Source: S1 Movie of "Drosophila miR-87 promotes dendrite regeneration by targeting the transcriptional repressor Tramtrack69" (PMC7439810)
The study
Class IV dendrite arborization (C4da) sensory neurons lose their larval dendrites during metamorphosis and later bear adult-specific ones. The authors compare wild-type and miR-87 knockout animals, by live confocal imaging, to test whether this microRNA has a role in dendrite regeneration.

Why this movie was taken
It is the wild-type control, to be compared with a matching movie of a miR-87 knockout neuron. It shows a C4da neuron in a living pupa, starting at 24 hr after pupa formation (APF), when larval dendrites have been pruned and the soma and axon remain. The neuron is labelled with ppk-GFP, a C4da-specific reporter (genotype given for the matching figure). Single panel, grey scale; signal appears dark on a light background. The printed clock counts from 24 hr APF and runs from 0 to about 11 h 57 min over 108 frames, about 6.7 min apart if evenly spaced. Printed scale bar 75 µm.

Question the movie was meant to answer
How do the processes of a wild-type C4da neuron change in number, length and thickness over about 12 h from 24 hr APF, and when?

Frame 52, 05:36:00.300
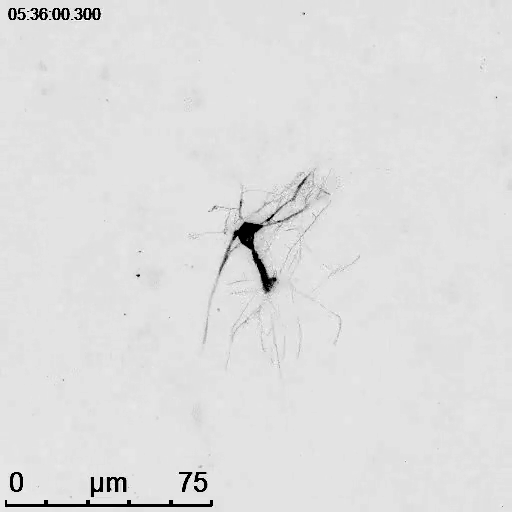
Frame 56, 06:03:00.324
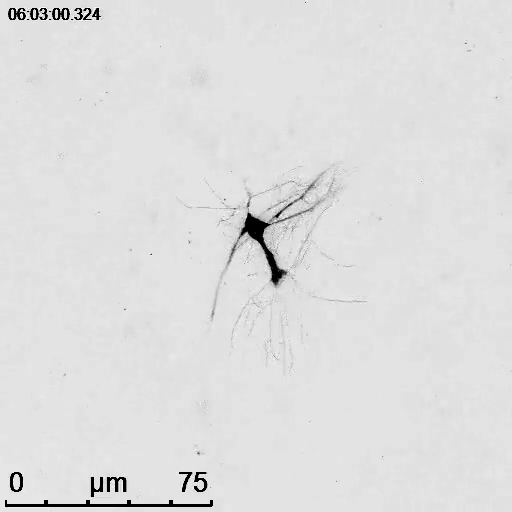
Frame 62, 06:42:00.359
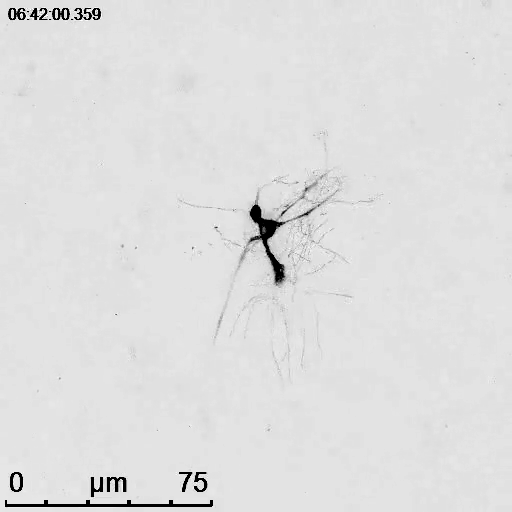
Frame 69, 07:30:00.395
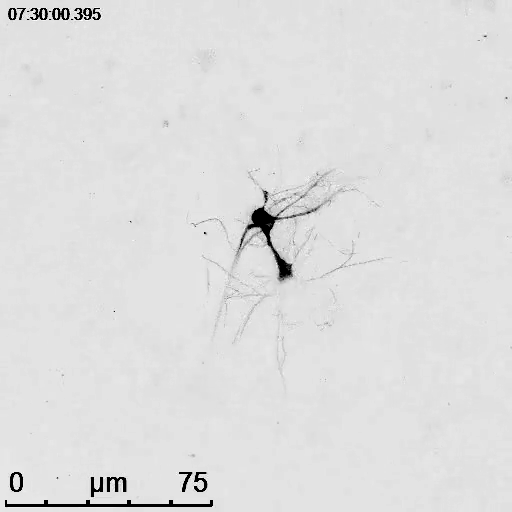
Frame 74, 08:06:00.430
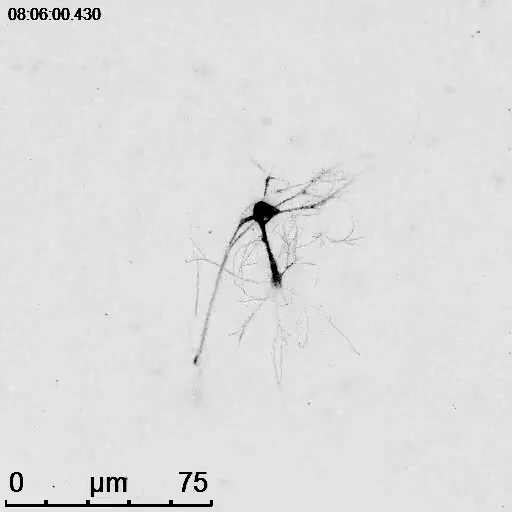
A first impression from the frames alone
A postmitotic soma nearly pinches off a GFP-rich lobe, then takes it back. Seen: the angular apex rounds into a lobe by about 6 h 30. Its waist narrows until at 7 h 03 it looks like a separate ball on the apical stub. By 7 h 18 it has rejoined, and the soma is compact by 7 h 30. The pale spot that may be the nucleus lies on the soma side of the waist at 6 h 42, so the lobe may lack a nucleus. Established: these neurons do not divide, and neurons elsewhere can extrude large cytoplasmic lobes. Inference: this could be a reversible bleb, an aborted extrusion, or a swollen branch base. It may be a way of handling leftover larval material or of redistributing cytoplasm. Tilt of a dumbbell-shaped soma is the main rival explanation.

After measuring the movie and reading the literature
Neuron body briefly becomes two joined balls
In one filmed fly sensory neuron regrowing its branches, the cell body once took the outline of two balls joined by a very thin link, the smaller about five micrometres wide at the base of one branch, and within about an hour was a single compact body again.

What cannot be tested comes first: there is no z-stack, no nuclear, membrane or neighbour-cell label, and one event in one wild-type neuron. Cause and mechanism are therefore open.

What is seen is clear. About 30-31 h after pupa formation, the soma of this wild-type C4da neuron is a single angular block at 06:24. At 06:30 its apical corner rounds up, by 06:51 a lobe sits on a narrow neck, and at 07:03 it looks like a separate ball about 5 µm across, 8.6 µm from the centre of the core. By 07:18 the two form one cone and by 07:30 one compact soma. An automatic search found the second apical body only in frames 61-66. A faint bridge persists at 07:03, so separation is not shown.

Whole-cell tilt is unlikely: the right-hand arbor hardly moves while the lobe travels, and the core silhouette shrinks by about a fifth and then recovers. Against this, the total silhouette grows while the lobe is out, the stalk tip shifts sideways at 07:03, and a lobe swinging locally in depth would look similar. The field shows no jolt and brightness is stable. The pale spot, probably the nucleus, lies in the core at 06:36-06:42, but is not seen when the neck is thinnest, so the first reader's idea of a lobe without a nucleus is only partly supported.

The most economical reading is that somatic cytoplasm briefly swelled the base of the apical branch. The lobe carries that branch, the cell elsewhere sends thick cytoplasm into its lower dendrite, and the authors describe branch thickening at this stage. The apical branch later disappears, so this may be a failed trial. An aborted extrusion is less likely, since everything returned; external squeezing remains open.

After merging, the soma lay further from the lower stalk tip, 26 µm against about 18.5 µm. But it had been 22.5 µm away two hours earlier, about half of the shift is shared with other branches, and merging itself moves the measured centre. A dilation-then-follow step is a lead, not a result.

The knockout neuron showed none (0 of 1). Fig 3 jumps from 6:00 to 10:00. Nine searches found no reversible soma lobe in these neurons; nearest is the abrupt soma movement of the dbd neuron. This is a well-measured single event, not yet a phenomenon.

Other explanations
1. External squeeze by epidermal turnover, muscle or a haemocyte (about 15%). For: pupal abdominal epidermis is being replaced (abstracts only) and tissue movement moves C4da somata at 5-12 h APF. Against: no excess field motion in f60-67, neighbouring branches not visibly deformed. Neighbour cells unlabelled, so not excluded.
2. Tilt, or a constant lobe swinging into view (about 17%). For: projection only; total silhouette rises 8-18%; the core centre moved about 9-11 px to the right in f59-62; the stalk tip moved up to 10 px in x by f65. Against: right-hand arbor stays within about 2.5 px from f59 to f66 while the lobe separates 24 px from the core, and the core silhouette shrinks and recovers. Whole-cell tilt is unlikely; a local swing in depth is not excluded.
3. Aborted extrusion like an exopher (about 8%). For: several microns wide, narrow neck, nucleus in the core in f61-62. Against: re-merges, carries a branch, no debris left, no stress or cargo marker.
4. Another GFP-bright cell or debris passing (about 3%). A dark ball exists elsewhere early in the movie; but this lobe leaves and rejoins the soma with compensating area.
5. Codec, saturation or splice artefact (about 2%). Six consecutive graded frames and a normal clock argue against.

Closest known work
Nearest paper opened: PMC3275534 (by passages). dbd, another Drosophila sensory neuron, filmed at 24-45 h APF; its soma migrates, and is jerked for one to three frames at dendrite outgrowth. Same: animal, stage, abrupt soma movement tied to outgrowth. Left as new: a reversible second lobe on a thin neck, in a C4da neuron; n = 1.
PMC7439810 (opened by passages): same cell and movie; soma protrusions and branch thickening, not this lobe.
PMC5532600 (not opened, abstract only): swelling at the proximal leading process of migrating cortical neurons. Similar shape; differs in being migrating mammalian neurons.
PMC11386954 (opened by passages) and PMC10023159 (opened by keyword, no match; abstract seen): C. elegans exophers, large soma extrusions. Differ: stressed worm neurons, extruded and engulfed; no retraction in what I read.
PMC9856751 (opened by passages): tissue movements pull C4da neurons at 5-12 h APF; different stage, severing.
PMC2762467 (opened by passages): live imaging of pupal da neurons; no soma lobe in passages read.
PMC13538037 (opened by passages): soma-started actin waves entering one neurite; possible mechanism only.
PMC11128279 (opened by passages): C4da regrowth; nothing on soma shape in passages read.

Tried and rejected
A straight-line neck profile missed the soma axis and gave false zero widths; replaced by distance-transform and connection-threshold measures. Lobe brightness unusable because the soma is clipped. Multiple automatic peaks in the knockout are ridge duplicates inside one soma. Axon-region registration jumped by about 20 px and was not used. Stalk-tip detection fails from f90, so only earlier frames are used. The claim that the soma follows the lobe was lowered to a weak lead: earlier distances were as large, and about half of the shift is shared by the right-hand branches.

